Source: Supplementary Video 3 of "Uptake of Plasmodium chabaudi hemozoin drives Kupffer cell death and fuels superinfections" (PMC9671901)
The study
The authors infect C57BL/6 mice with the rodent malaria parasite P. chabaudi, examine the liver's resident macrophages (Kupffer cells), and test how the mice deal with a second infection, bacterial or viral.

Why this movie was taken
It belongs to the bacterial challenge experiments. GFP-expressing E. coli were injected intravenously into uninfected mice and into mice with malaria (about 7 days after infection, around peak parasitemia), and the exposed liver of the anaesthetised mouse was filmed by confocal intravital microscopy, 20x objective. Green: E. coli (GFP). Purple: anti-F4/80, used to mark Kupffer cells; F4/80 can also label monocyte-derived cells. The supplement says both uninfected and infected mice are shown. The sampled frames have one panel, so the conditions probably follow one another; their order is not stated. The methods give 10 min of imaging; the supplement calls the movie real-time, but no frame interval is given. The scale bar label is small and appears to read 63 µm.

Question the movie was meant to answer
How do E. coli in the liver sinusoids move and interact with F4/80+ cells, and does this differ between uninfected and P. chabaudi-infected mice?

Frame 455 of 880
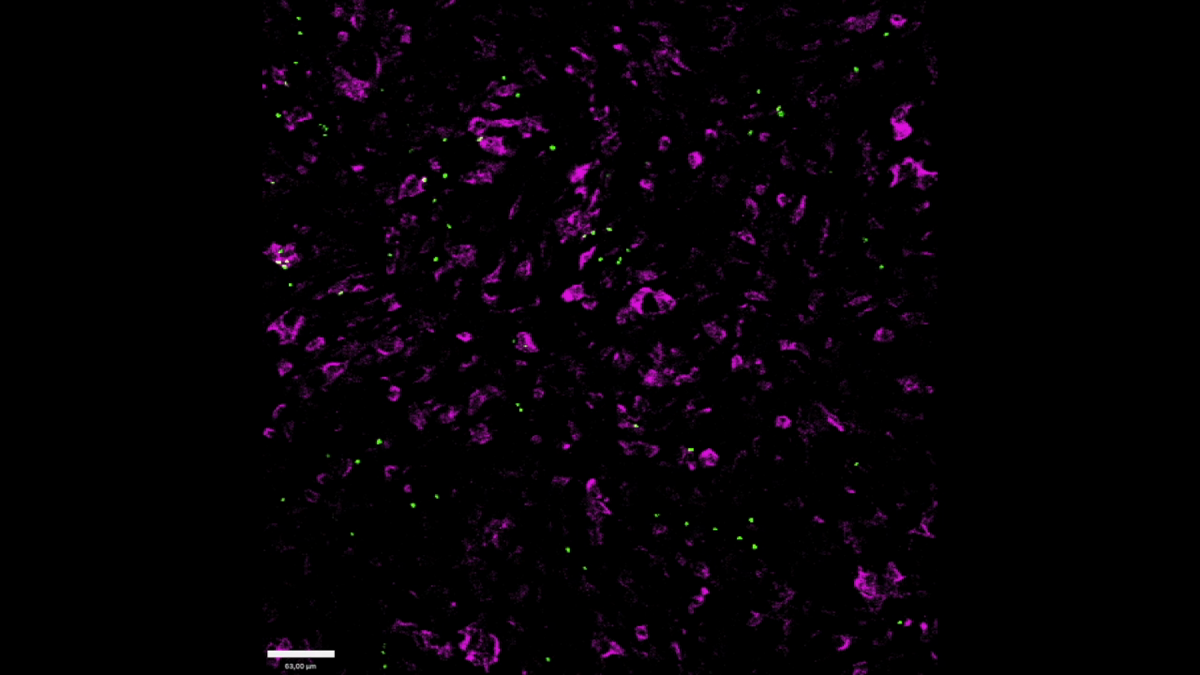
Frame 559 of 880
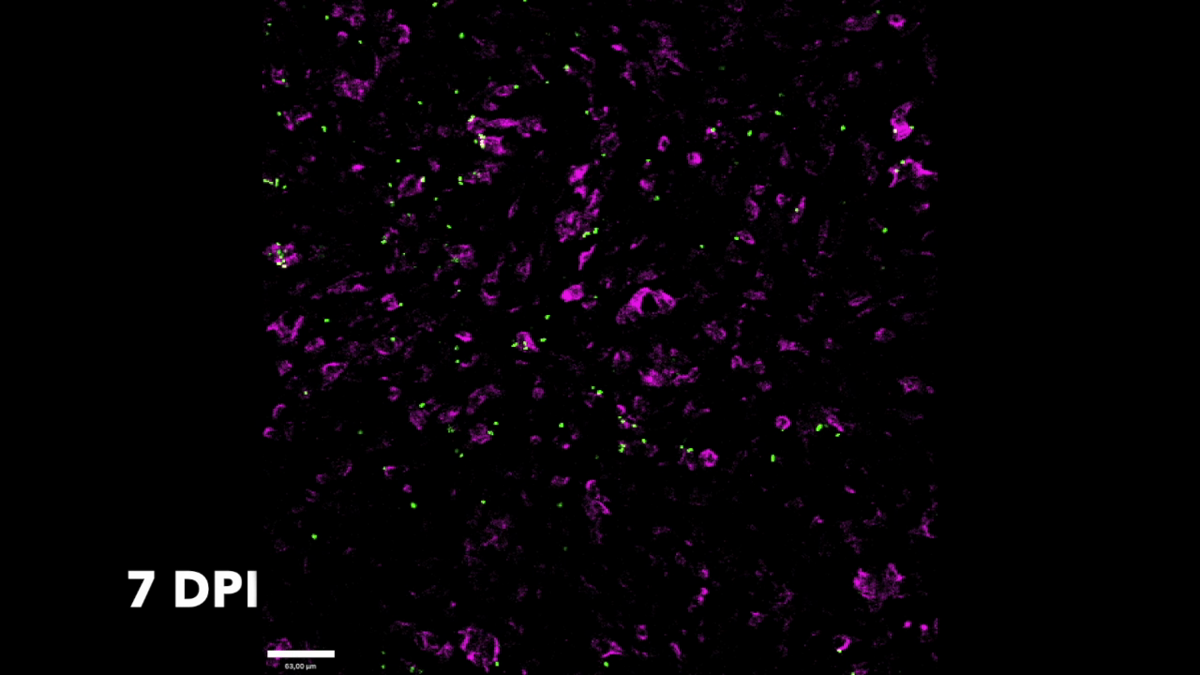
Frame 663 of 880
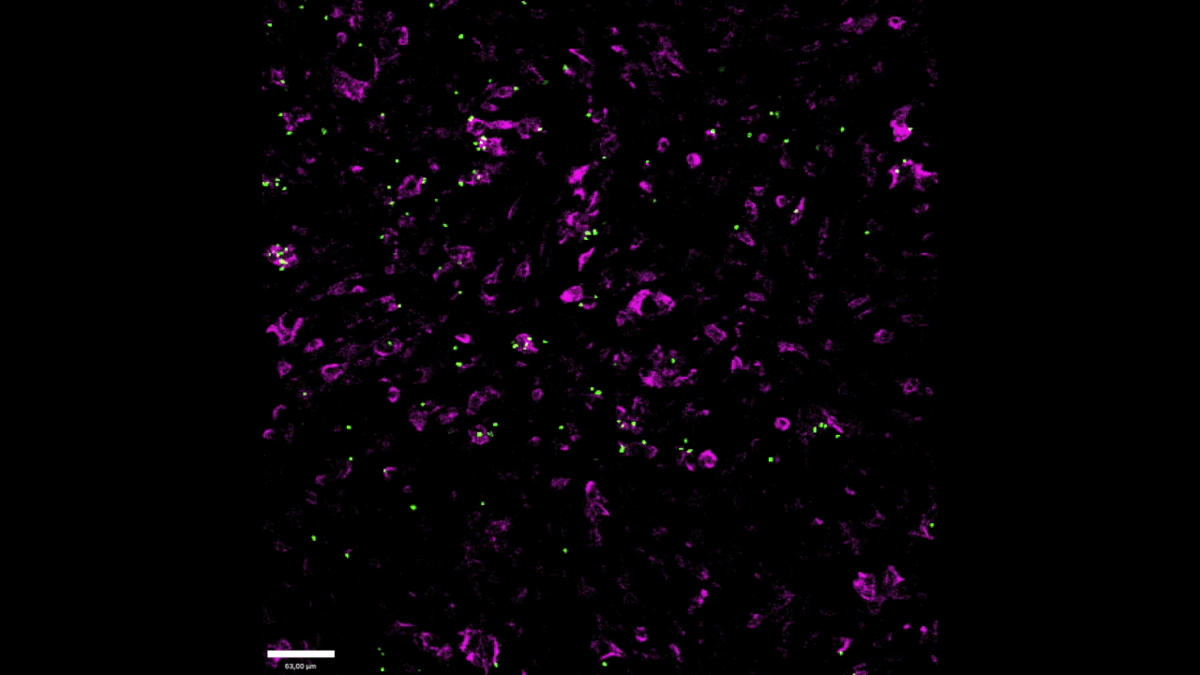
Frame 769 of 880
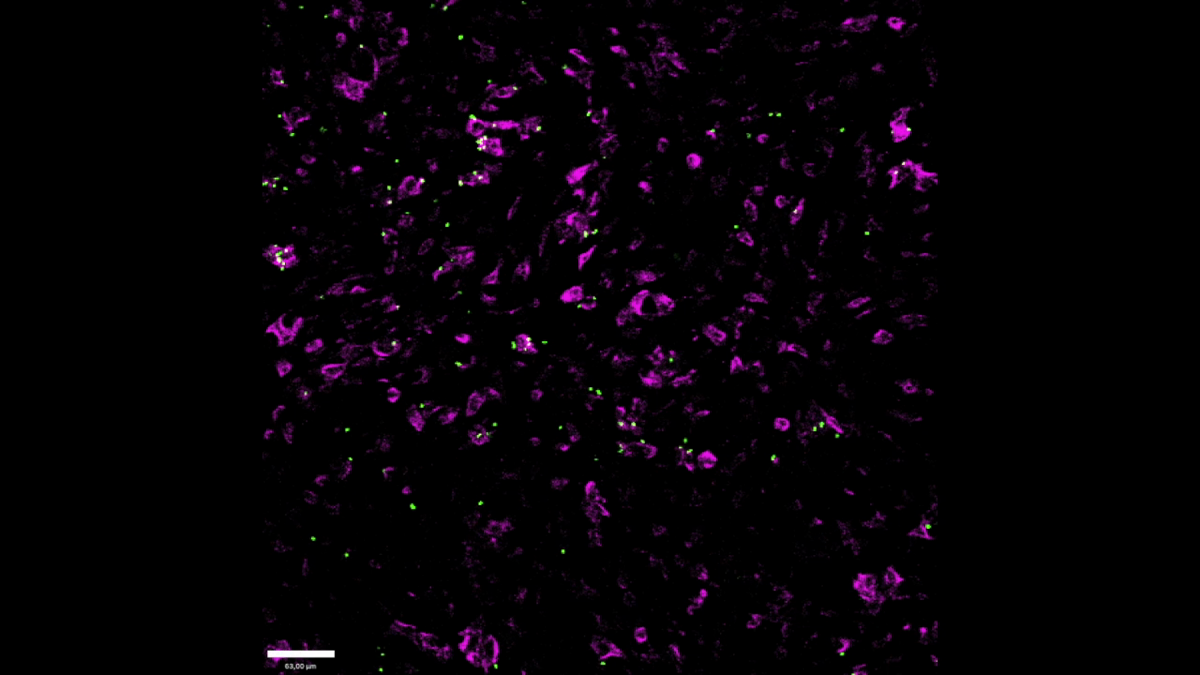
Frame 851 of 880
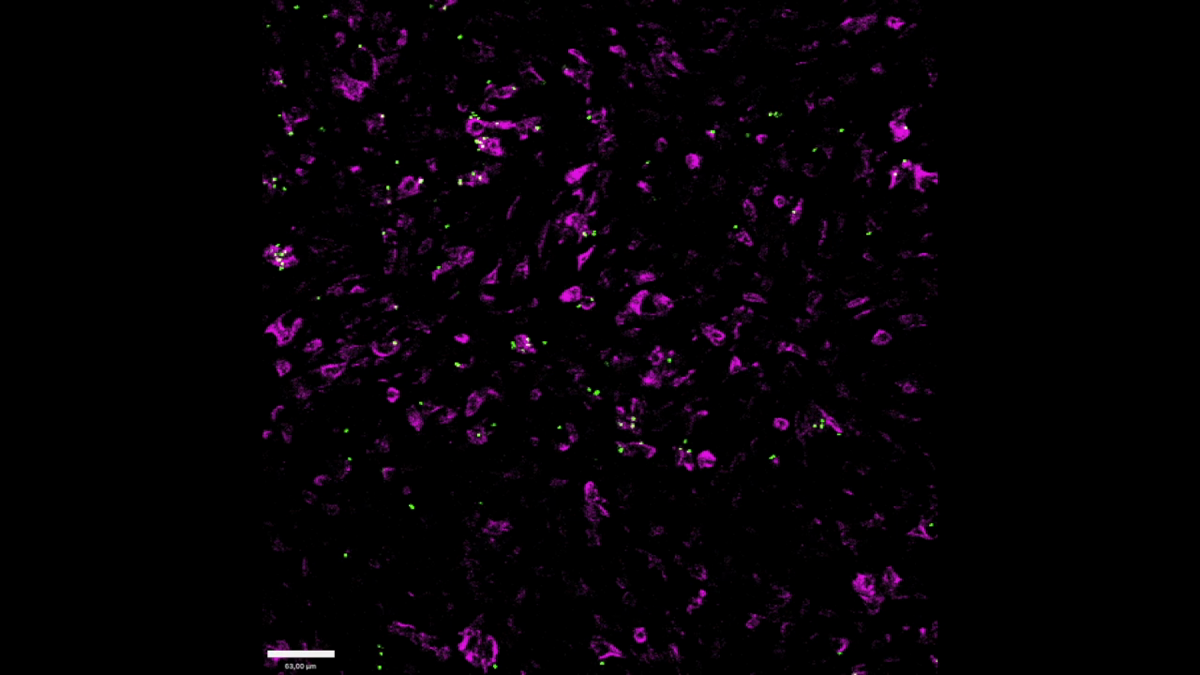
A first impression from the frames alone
Macrophages in one field divide into loaded hubs and cells that stay empty in view. Frames: the ragged cell carries several bacteria from the earliest scans and the compact cell builds a lasting cluster, while the large Y-shaped and dark-gap cells remain empty in view although bacteria arrive nearby and briefly lie inside the gap. Inference: the cells may differ in origin (resident or monocyte-derived), receptor level, or prior load of parasitised cells and hemozoin. Local perfusion and chance are alternatives.

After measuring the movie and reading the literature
One malaria-liver macrophage catches far more bacteria
In one malaria-infected liver field, 1 of 105 macrophage-like objects held clearly more bacteria than its size and nearby traffic predict, while the cells that stayed empty are mostly no more than chance allows, so the movie does not show two kinds of macrophage.

No test available here can tell what kind of cells these are: there is no origin or receptor marker, hemozoin image, plasma dye, z-stack or second mouse. The tests that could be run narrow the claim to one cell.

What is seen. In the day 7 malaria field some F4/80+ cells fill with E. coli and others stay empty, as the first reader said. The ragged cell has 2-3 bacteria in the first visible scans and keeps about six. The compact cell gathers four. The Y-shaped cell has none, and the dark-gap cell has one brief visitor at frame 461.

How uneven is it? Of 154 arrest sites, 67 lie on cells (43.5% against 10% for a shifted map), and 31 of 105 objects ever held a lasting bacterium. This is more uneven than perimeter and local traffic predict (p<=0.0006), largely through the ragged cell. Without it, p is 0.005-0.063 for sites and 0.21 for late load. After correction over all cells, 1 of 105 is a robust hub; the compact cell is not, and the bulky complex depends on the traffic model. Empty large cells are not in excess: 16 of 32, model 8-19. Y and gap both being empty has a chance of 0.016-0.22, but they were picked by eye. A simulated half-inert population would have been found about 86% of the time without the hub.

Does catching persist? By sites, yes: early-loaded cells took 22 of 32 later arrests, expected about 12. By net load gain it is not significant (9 of 19, p=0.14). Bacteria stopping away from F4/80+ cells are also 2.2 times denser around loaded cells. The uninfected segment shows no persistence, but with about 62% power.

My reading (inference): graded unevenness set largely by position and delivery, plus one real outlier that may be a strong catcher or an aggregate. Cell origin remains possible. Hemozoin presence is a poor divider, since the paper finds it in almost every F4/80+ cell at day 7.

Known already: Fig. 8D plots about 40% of Kupffer cells loaded at day 7. PMC9368782 reports reduced percentages and mean bacteria per loaded cell in acetaminophen injury. Skewed uptake is known in neutrophils (PMC5684128) and position-linked uptake in Kupffer cells (PMC2410253). What is left is a per-cell count in one malaria field, too little for a new class of macrophage.

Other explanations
1. True cell differences in capture (origin, receptor level, activation), about 25%. For: ragged-cell excess from the first scans; site-based persistence; looser outline in loaded large cells (solidity 0.75 vs 0.84, p=0.09). Against: 16 loaded and 16 empty large cells do not differ in area (p=0.87) or F4/80 brightness (p=0.81); net-gain persistence p=0.14. No identity marker.
2. Prior load of hemozoin or parasitised cells, about 5%. The paper scores almost all F4/80+ cells hemozoin-positive at day 7, so presence cannot divide them; amount is untested.
3. Chance given size and traffic for every cell, about 5%. Against: ragged cell survives correction over 105 cells. For: fits the Y, gap and compact cells and the late loads without the hub.
4. Section and segmentation, about 5%. Bacteria above or below the plane may be hidden; the bulky complex (1372 px) and ragged cell may be aggregates; F4/80 area varies with time.

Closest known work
PMC9368782 (opened, passages): nearest. Same E. coli intravital approach in acetaminophen liver injury; fewer KCs capture E. coli and mean E. coli per loaded F4/80+ cell falls. Same measures of capture; not malaria, and the passages read give means, not the spread between cells or hubs.
PMC9671901 (opened, source): percentage of KCs loaded; no per-cell counts.
PMC5684128 (opened, passages): neutrophil uptake is non-random, a few potent cells outcompete others. Same kind of skew; other cell type, in suspension.
PMC2410253 (opened): rat periportal KCs take up 2.2 times more zymosan than perivenous. Same position-linked heterogeneity; isolated cells.
PMC5028381 (opened, passages): bone-marrow-derived KCs took up two heat-killed bacteria more often than yolk-sac KCs, so origin need not make cells poor; radiation chimeras.
PMC13722319 (opened): review; enlarged or multinucleated KCs may enhance trapping in injury.
PMC7344233 (abstract only): Plasmodium and hemozoin-bound molecules impair antibacterial immunity.
Left as new: only a per-cell, traffic-corrected count in one malaria field with 1 of 105 outlier.

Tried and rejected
The first traffic map counted flicker on captured bacteria as passers and raised the ragged cell's expectation to 3.2 (dispersion p about 0.05); replaced by off-cell transients more than 5 px from arrests plus off-cell arrests. Under that first map, dispersion at a stricter threshold was not significant (p=0.11-0.23). Area and brightness rejected as predictors among large cells. 'The compact cell is a hub' rejected after correction, and 'empty cells refuse bacteria' rejected. Persistence by net load not significant. A check failed and was rerun as 31. Side note: short tracks die out in the infected field (248 to about 12 per 10 scans) but continue in the control, unlike the caption; focus change and unknown timing forbid a claim.

